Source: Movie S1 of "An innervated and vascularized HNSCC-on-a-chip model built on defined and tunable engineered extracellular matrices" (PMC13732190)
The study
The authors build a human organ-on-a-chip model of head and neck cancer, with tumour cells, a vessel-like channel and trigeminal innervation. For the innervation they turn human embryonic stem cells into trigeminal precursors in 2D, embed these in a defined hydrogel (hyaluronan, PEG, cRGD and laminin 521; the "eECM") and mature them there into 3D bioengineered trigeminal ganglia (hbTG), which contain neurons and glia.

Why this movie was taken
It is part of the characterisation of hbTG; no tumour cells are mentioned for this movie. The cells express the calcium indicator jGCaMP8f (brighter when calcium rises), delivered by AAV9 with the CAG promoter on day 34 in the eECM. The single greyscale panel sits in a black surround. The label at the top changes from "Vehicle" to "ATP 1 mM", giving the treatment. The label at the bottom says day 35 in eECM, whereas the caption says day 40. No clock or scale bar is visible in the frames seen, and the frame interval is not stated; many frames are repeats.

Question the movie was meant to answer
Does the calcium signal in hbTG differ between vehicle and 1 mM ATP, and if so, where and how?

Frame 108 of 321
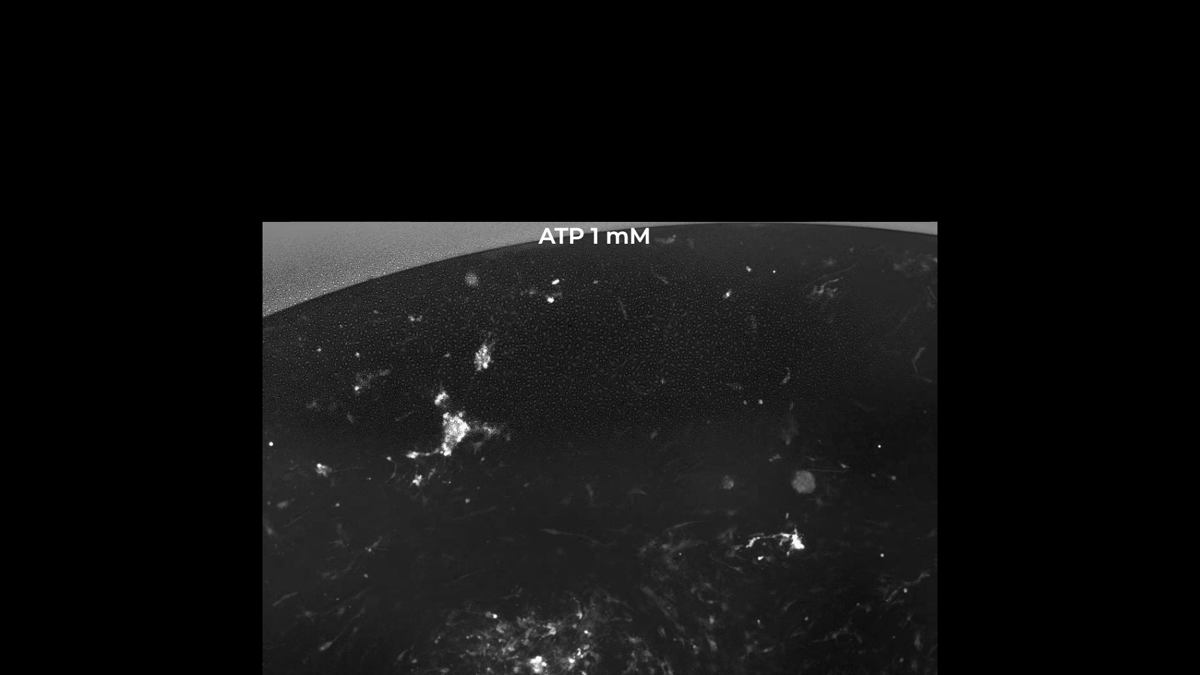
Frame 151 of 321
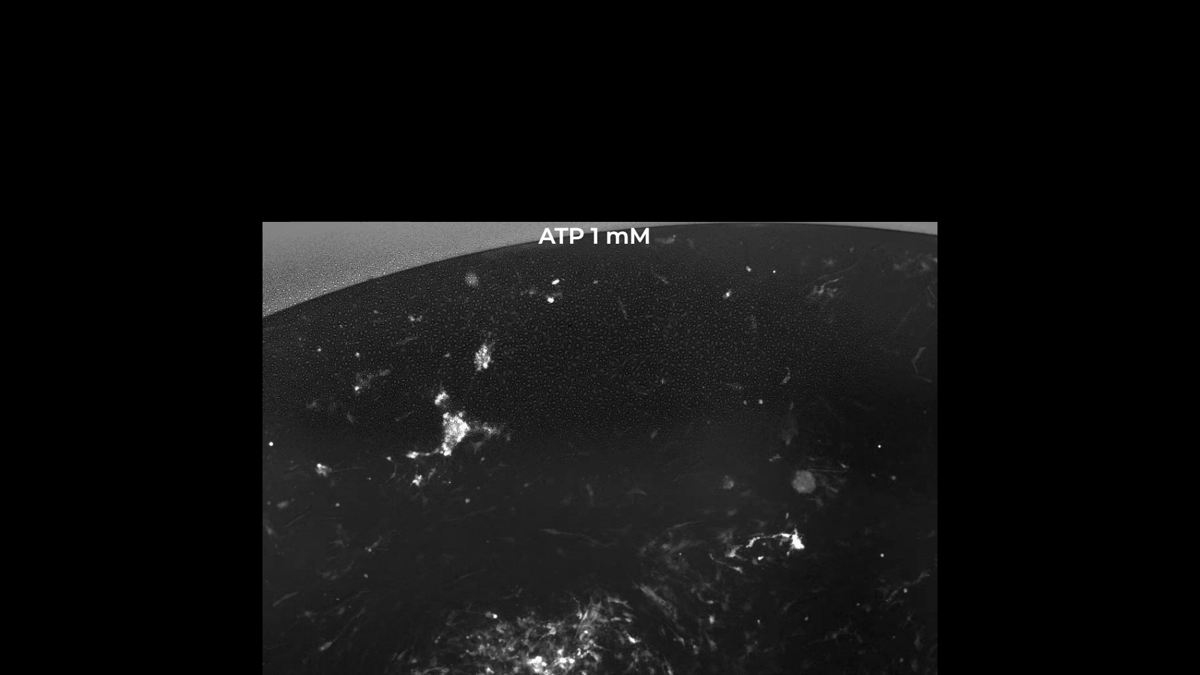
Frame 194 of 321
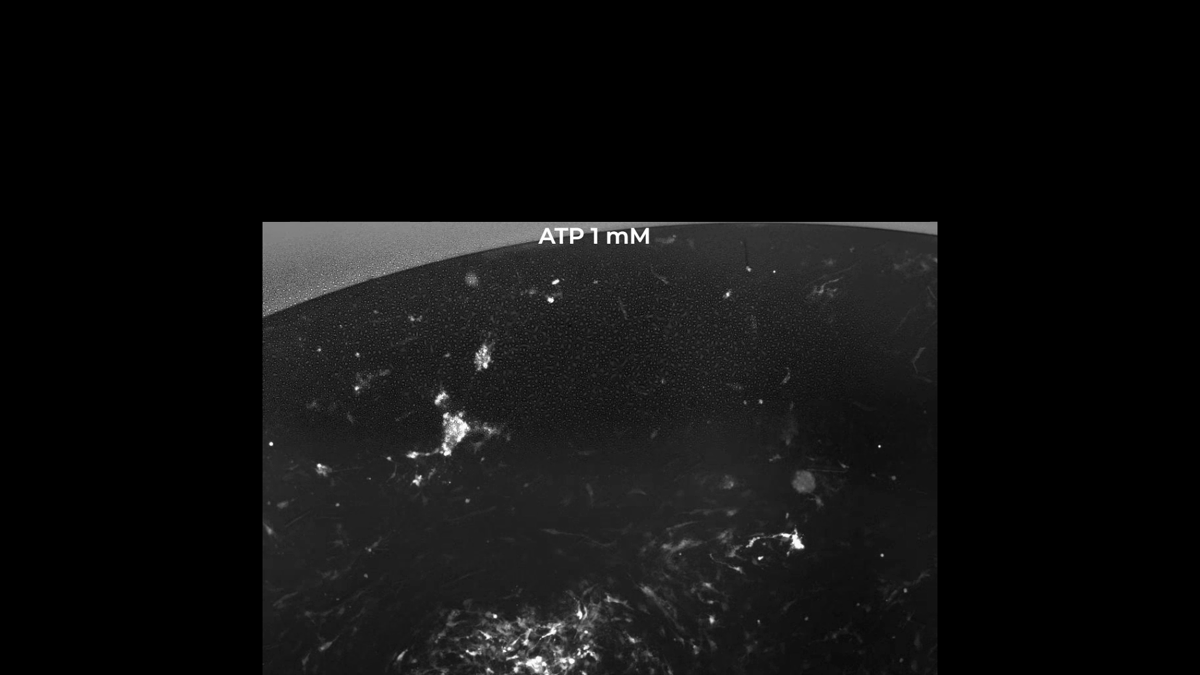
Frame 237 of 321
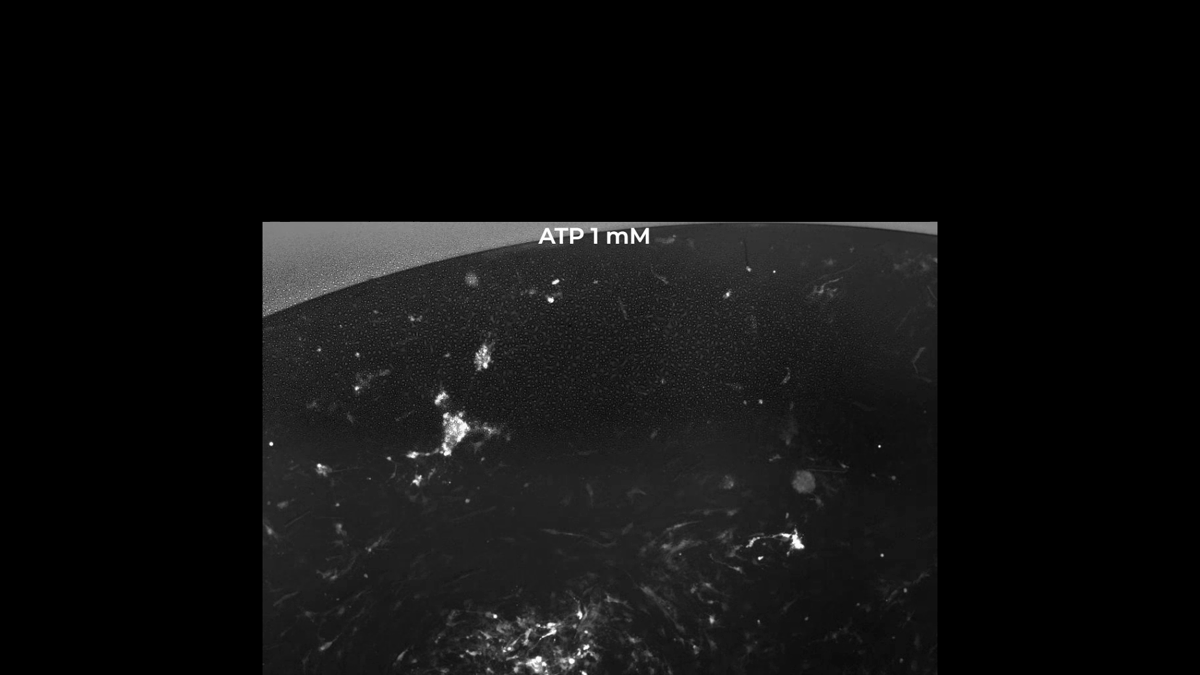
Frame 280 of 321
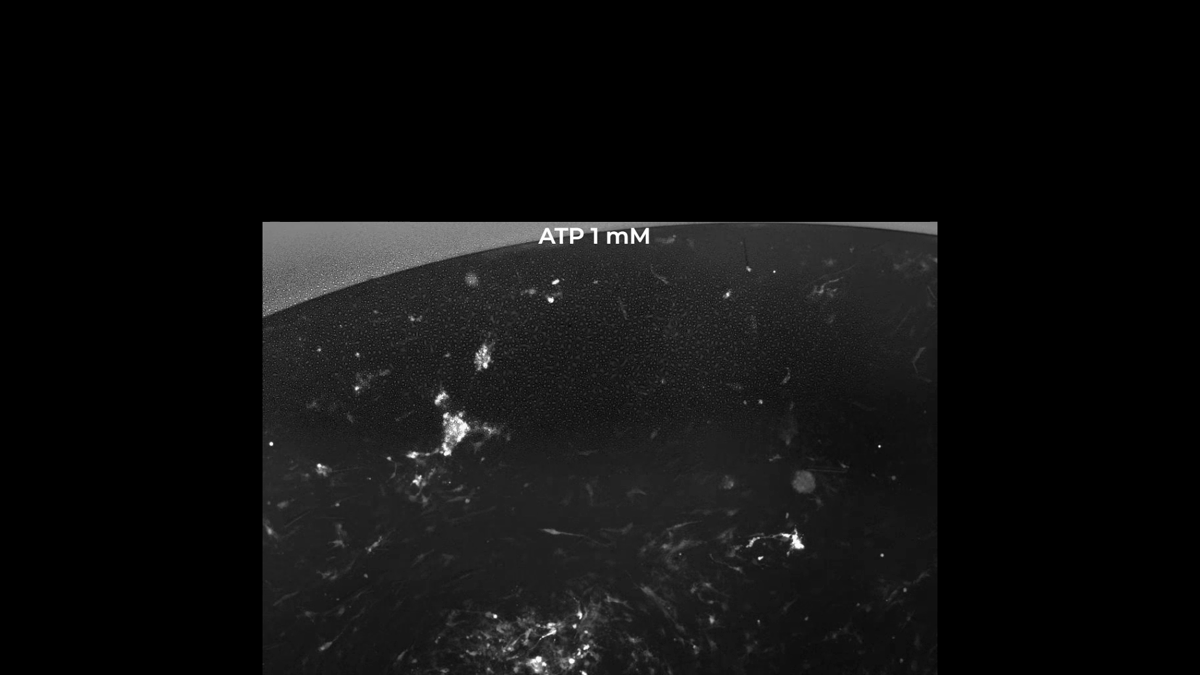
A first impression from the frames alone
The ATP response crosses the hbTG as an ordered front over about 180 frames. Seen: onsets at about 74 (lower right margin), 87-95 (below the neurite-bearing cell), 117-140 (right of the lower cluster), 134-180 (across the cluster), 185-200 (lower left) and 240-270 (below the upper left cluster). Distant cells at the same stage of the front rise together. The background predicts a vehicle/ATP difference but not a travelling front. Known: ATP can diffuse, be degraded by ectonucleotidases, and be released again by stimulated cells. Inference: simple diffusion should slow with distance, whereas a regenerative relay should hold a steadier speed. In the first case the front reports gel transport; in the second it reports tissue-wide glial or other non-neuronal signalling. If transport dominates, any whole-field average would mix delivery time with cell kinetics.

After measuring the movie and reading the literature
ATP calcium response sweeps across lab-grown ganglion tissue
In this one movie, cells in the lower half of a lab-grown trigeminal tissue light up in order from lower right to upper left around the addition of ATP; whether this shows how ATP arrived or a signal passed between cells was not tested.

What cannot be tested comes first. Without a tracer, blockers, another delivery side, or the time and place of ATP addition, the movie cannot say what carries the response. There is one movie and no replicate.

What is seen is an ordered response. In the lower part of the field, 106 of 139 usable responding spots rise within 25 frames of their neighbours; the median difference is 13 frames, against 35 after shuffling. Onset increases with distance from the lower right corner (Spearman 0.78), running from about 80 at the lower right to about 250 below the upper left cluster, as the reader described. The order is loose: a plane explains 72% of the variance for these 139 spots and 58% for all 156 responders, and 88 of 139 lie within 20 frames of it. None of 143 spots crossed the threshold in the vehicle window, though they were selected by their later response.

Several results limit the claim. Some spots rise before the ATP label, a few of them at the left edge and out of order, and shading changes at frames 51-65 suggest an earlier addition. Above y=230 only 7 of 154 baseline spots respond, and at the upper right 1 of 26 where the plane predicts arrival. The front therefore does not cross the whole tissue.

On mechanism, the reader asked whether the front slows. The data show no curvature (-2.2 [-7.1, 2.1]). The same test found simulated diffusion from the visible corner every time and from 200 pixels outside in 70% of runs, but from 800 pixels only 8%. Near-source lateral diffusion is thus disfavoured, which counts against the simplest form of my own reading. A distant source, bulk mixing, arrival through depth, and a cell-to-cell relay remain. Terciles hint at slowing. Similar speeds in three zones do not exclude a relay, because their densities differ little. I put lateral delivery at 55%, depth or geometry at 15% and relay at 20%.

The paper cites the movie only as evidence of ATP-evoked responses. Its Fig. S1B shows a 500 Da tracer spreading in the chip, but nothing on ATP onset; Fig. 4 could not be opened. The nearest opened paper, PMC5640625, already separates diffusion from relay in ATP-linked calcium waves in astrocytes. What is new is only the preparation. The practical caution is that whole-field averages here mix onsets spread over about 180 frames.

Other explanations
(1) Regenerative ATP or gap-junction relay, about 0.2. For: no curvature, and near-source diffusion disfavoured. Against: terciles along the front suggest slowing (3.0, 2.6, 2.2 px/frame); upper zone silent. Speed does not differ between the cluster and two other zones (1.76, 2.15, 1.66), but responder density there is 13, 12 and 7 per 50 px radius and the intervals are wide, so this is not a real test of density dependence; density against residual onset, rho 0.13, p 0.14. Cell types are not labelled.
(2) Depth in gel or gel geometry, about 0.15. Rim distance alone fits worse (R2 0.52), but rim plus x comes close to the plane (0.66 against 0.71), and a sharpness proxy for depth is null but weak (rho 0.11, p 0.18).
(3) Cell-type latency, spontaneous activity or mechanical effect of the addition, about 0.07. May explain left-edge cells at frames 57-70.
(4) Imaging artefact, about 0.03. Against: no drift, local background subtracted, individual rise and fall.

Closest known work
Nearest: PMC5640625 (opened by keyword): in astrocyte cultures the distal calcium wave reports passive diffusion of ATP, the proximal part needs gap junctions (9.3 and 22.6 um/s). Same: ordered calcium responses linked to ATP, with relay and diffusion as the rival readings. Differs: mechanical start, endogenous ATP, tested with blockers. Left as new: only that an ordered response is seen in one human hydrogel-grown trigeminal culture.
PMC9586480 (opened by keyword): plant calcium waves as readout of agonist diffusion and bulk flow, with slowing measured.
PMC7781602 (opened by keyword): relay theory, constant speed, density dependence.
PMC2857883 (opened by keyword): ATP-dependent waves in epithelial monolayers, also with exogenous ATP.
PMC9330736 (opened by keyword): BzATP bolus on mouse DRG activates glia and neurons; no front in the passages read.
Not opened: PMC7148261, PMC5696352 (search entries).

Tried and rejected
Radial, squared and free-power onset models: no better than a plane, some sources run to infinity. A quadratic surface is modestly better (R2 0.75 against 0.71), so the front is not exactly planar. First exponent scan had the wrong distance sign; discarded and redone in a check. My earlier statement that equal speeds in dense and sparse zones count against relay is withdrawn: responder density in two of the zones is nearly equal. My earlier statement that the distance test is wholly undecidable is narrowed: it disfavours a near source. Event counts per window are contaminated by shading and label changes and not used. Amplitude does not explain residuals. Rise time rises weakly with arrival (rho 0.17, p 0.045).

